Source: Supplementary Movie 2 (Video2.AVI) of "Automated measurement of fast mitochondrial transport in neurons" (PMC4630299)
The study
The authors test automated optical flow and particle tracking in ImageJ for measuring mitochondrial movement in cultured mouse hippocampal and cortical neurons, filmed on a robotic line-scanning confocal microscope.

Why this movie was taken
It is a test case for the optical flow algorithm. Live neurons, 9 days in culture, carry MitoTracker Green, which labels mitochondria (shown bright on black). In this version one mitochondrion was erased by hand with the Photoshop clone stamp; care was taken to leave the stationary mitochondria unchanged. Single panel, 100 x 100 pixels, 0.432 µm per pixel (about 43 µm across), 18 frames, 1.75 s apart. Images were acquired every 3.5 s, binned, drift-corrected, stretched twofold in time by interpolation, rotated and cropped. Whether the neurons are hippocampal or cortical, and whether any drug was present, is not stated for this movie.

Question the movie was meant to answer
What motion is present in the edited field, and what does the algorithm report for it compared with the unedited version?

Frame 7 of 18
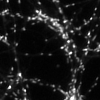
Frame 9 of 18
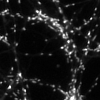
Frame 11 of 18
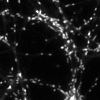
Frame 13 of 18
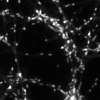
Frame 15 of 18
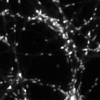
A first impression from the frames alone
A fixed mitochondrion puts out, partly shortens, re-extends and withdraws a thin arm without net transport or division. Seen: the body is compact through about frame 7, tapers into an arm of about 1 µm by frame 9, keeps it through frames 10-13 with changing length and thickness, and is a short bright rod again by frames 15-17. The body stays in place and no fragment remains. Established: kinesin-1 can pull tubules from mitochondria in other cells, and neuronal mitochondria can be anchored. Inference: a motor pulls one end against a tether, and the tubule recoils or is hauled back when the pull ends. A tethered organelle probing nearby tracks would be scored as stationary by centroid tracking although its motors are engaged. Interpolation means the whole episode may rest on only about three to four real acquisitions.

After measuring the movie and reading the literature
A parked mitochondrion briefly sends out an arm
In one cultured mouse neuron field, 1 mitochondrion that stayed in place had a thin, finally beaded arm reaching about 1-1.5 micrometres further out in 3 of 9 real snapshots and then looked compact again, but the movie cannot tell a stretched single mitochondrion from a second small one shuttling out and back.

First, what failed: the movie cannot show that the arm and the body are one organelle. A substitute test came out even, and motor and anchor are untested. This is one event, at one organelle, in three of nine real snapshots of one field.

Nearly all mitochondria here sit still for 28 seconds. One compact bright one in the arcing tract keeps its place, puts out an arm up and to the right, and becomes compact again. The unedited Movie 1 shows the same, and the erasure lies about 20 pixels away. The movie was stretched twofold in time; I reproduced that to 0.22 grey level and undid it, leaving nine snapshots 3.5 s apart. The arm is present at 14, 17.5 and 21 s only. Its reach grows by 1.2, 0.9 and 1.5 um over a constant value in all six compact snapshots. Drift is about 0.1 pixel. Only this site and the known transported mitochondrion show a strong out-and-back change lasting two or more snapshots.

The total light around the organelle does not rise while the arm is out (4707-4742, against 4634-4742), and the body dims as the arm brightens. So the moving material was already there. Some body pixels are saturated, so this is approximate.

Two readings remain. One mitochondrion may have been drawn out and pulled back (47%). Or a small second mitochondrion, hidden in the body's glare, may have moved out and returned (43%). At 21 s the tip is a bead with a dip behind it. Moving that bead, unchanged, back toward the body reproduces 14 and 17.5 s as well as a stretchable arm does, which favours neither. In the early compact state a rigid bead fits somewhat worse, slightly favouring one deformable organelle, but saturation weakens this. A faint dot below is displaced about 0.9 um for one snapshot and returns, so small separate excursions may happen here. The body does not return exactly to its earlier form.

The first reader's description holds in outline. Corrections: the arm lasts to frame 14, ends as a bead, and absence of division is not established. Speeds of at least 0.34 um/s out and 0.43 um/s back fit motor transport but identify no motor and suit both readings.

The paper mentions small back-and-forth movements of stationary mitochondria, and its flow map has unlabelled specks near this spot. Thin mitochondrial tubules that extend and retract are established in non-neuronal cells (PMC7478960; PMC10998583). What is left is at most one candidate neuronal example, useful as a caution about what 'stationary' hides.

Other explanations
1. A second small mitochondrion, resting within the body's blurred spot, moves out about 1-1.5 um and returns. About 43%. For: bead at 21 s, itself slightly elongated like ordinary small mitochondria here (1.05 x 0.64 px against 1.1-1.2 x 0.8 for axonal dots); the rigid-bead fit to 14 and 17.5 s is as good as a stretchable arm; light is conserved here too; a faint dot below at (71,60) is displaced about 2 px (0.9 um) at 17.5 s only and returns. Against: poorer rigid fit in the early compact state, limited by clipping. 
2. A rod tilting or refocusing. About 7%. For: conserves light, changes length. Against: a uniform rod lying flat should be evenly bright; instead a bright body stays with a dim arm, then a bead; most neighbours do not change. No z-stack exists, so not directly tested. 
3. Editing, interpolation, drift or scan distortion. About 3%. Against: unedited movie, three real acquisitions, drift about 0.1 px, adjacent organelles still. The dot below moving at 17.5 s is a slight point in favour of a local disturbance at that one time, but not at 14 or 21 s. 
4. A separate organelle entering from elsewhere. Under 1%: the bead's fitted flux is about 440, about 9% of the box sum, and the box sum does not rise.

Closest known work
Nearest opened: PMC7478960 (passages): mitochondrial dynamic tubulation, 'thin tubules are rapidly extended and retracted from mitochondria', driven by KIF5B on microtubules, in cultured non-neuronal cells. Same: rapid out-and-back thin extension. Differs: cell type, molecular evidence, confirmed tubules. 
PMC10998583 (opened, passages): protruding tail-like tubules that divide or retract back to the body, in COS-7, U2OS, 3T3, HeLa, NRK-52E. Same: extension then retrieval. Differs: non-neuronal cells in the passages read; partly optogenetic force. 
PMC8077471 (review, opened, passages): credits Wang 2015 (PMC4650629, not openable) with kinesin-1/TRAK tubulation and covers neuronal anchoring. 
Search hits on neurons were not opened; none described this arm in the text shown, which is weak evidence of absence. What is left as new: at most one candidate example in a neuron.

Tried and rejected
Clone-stamp residue: rejected. Interpolation ghost: rejected by inversion to 9 acquisitions. Drift: rejected. Incoming object: rejected by the constant box sum. 
Came out against or undecided: Gaussian rigid-bead versus deformable arm, undecided (rms 11.8 against 10.2, noise 4); 21 s bead moved unchanged into 14 and 17.5 s, fits as well as a stretchable arm, so my earlier argument from a continuous taper is withdrawn; full return to the original shape, not supported. 
Census: of 92 local peaks, this spot has the largest ring change after three peaks on the axon of the moving mitochondrion (55.5 against median 11.6); the out-and-back census is in a check.

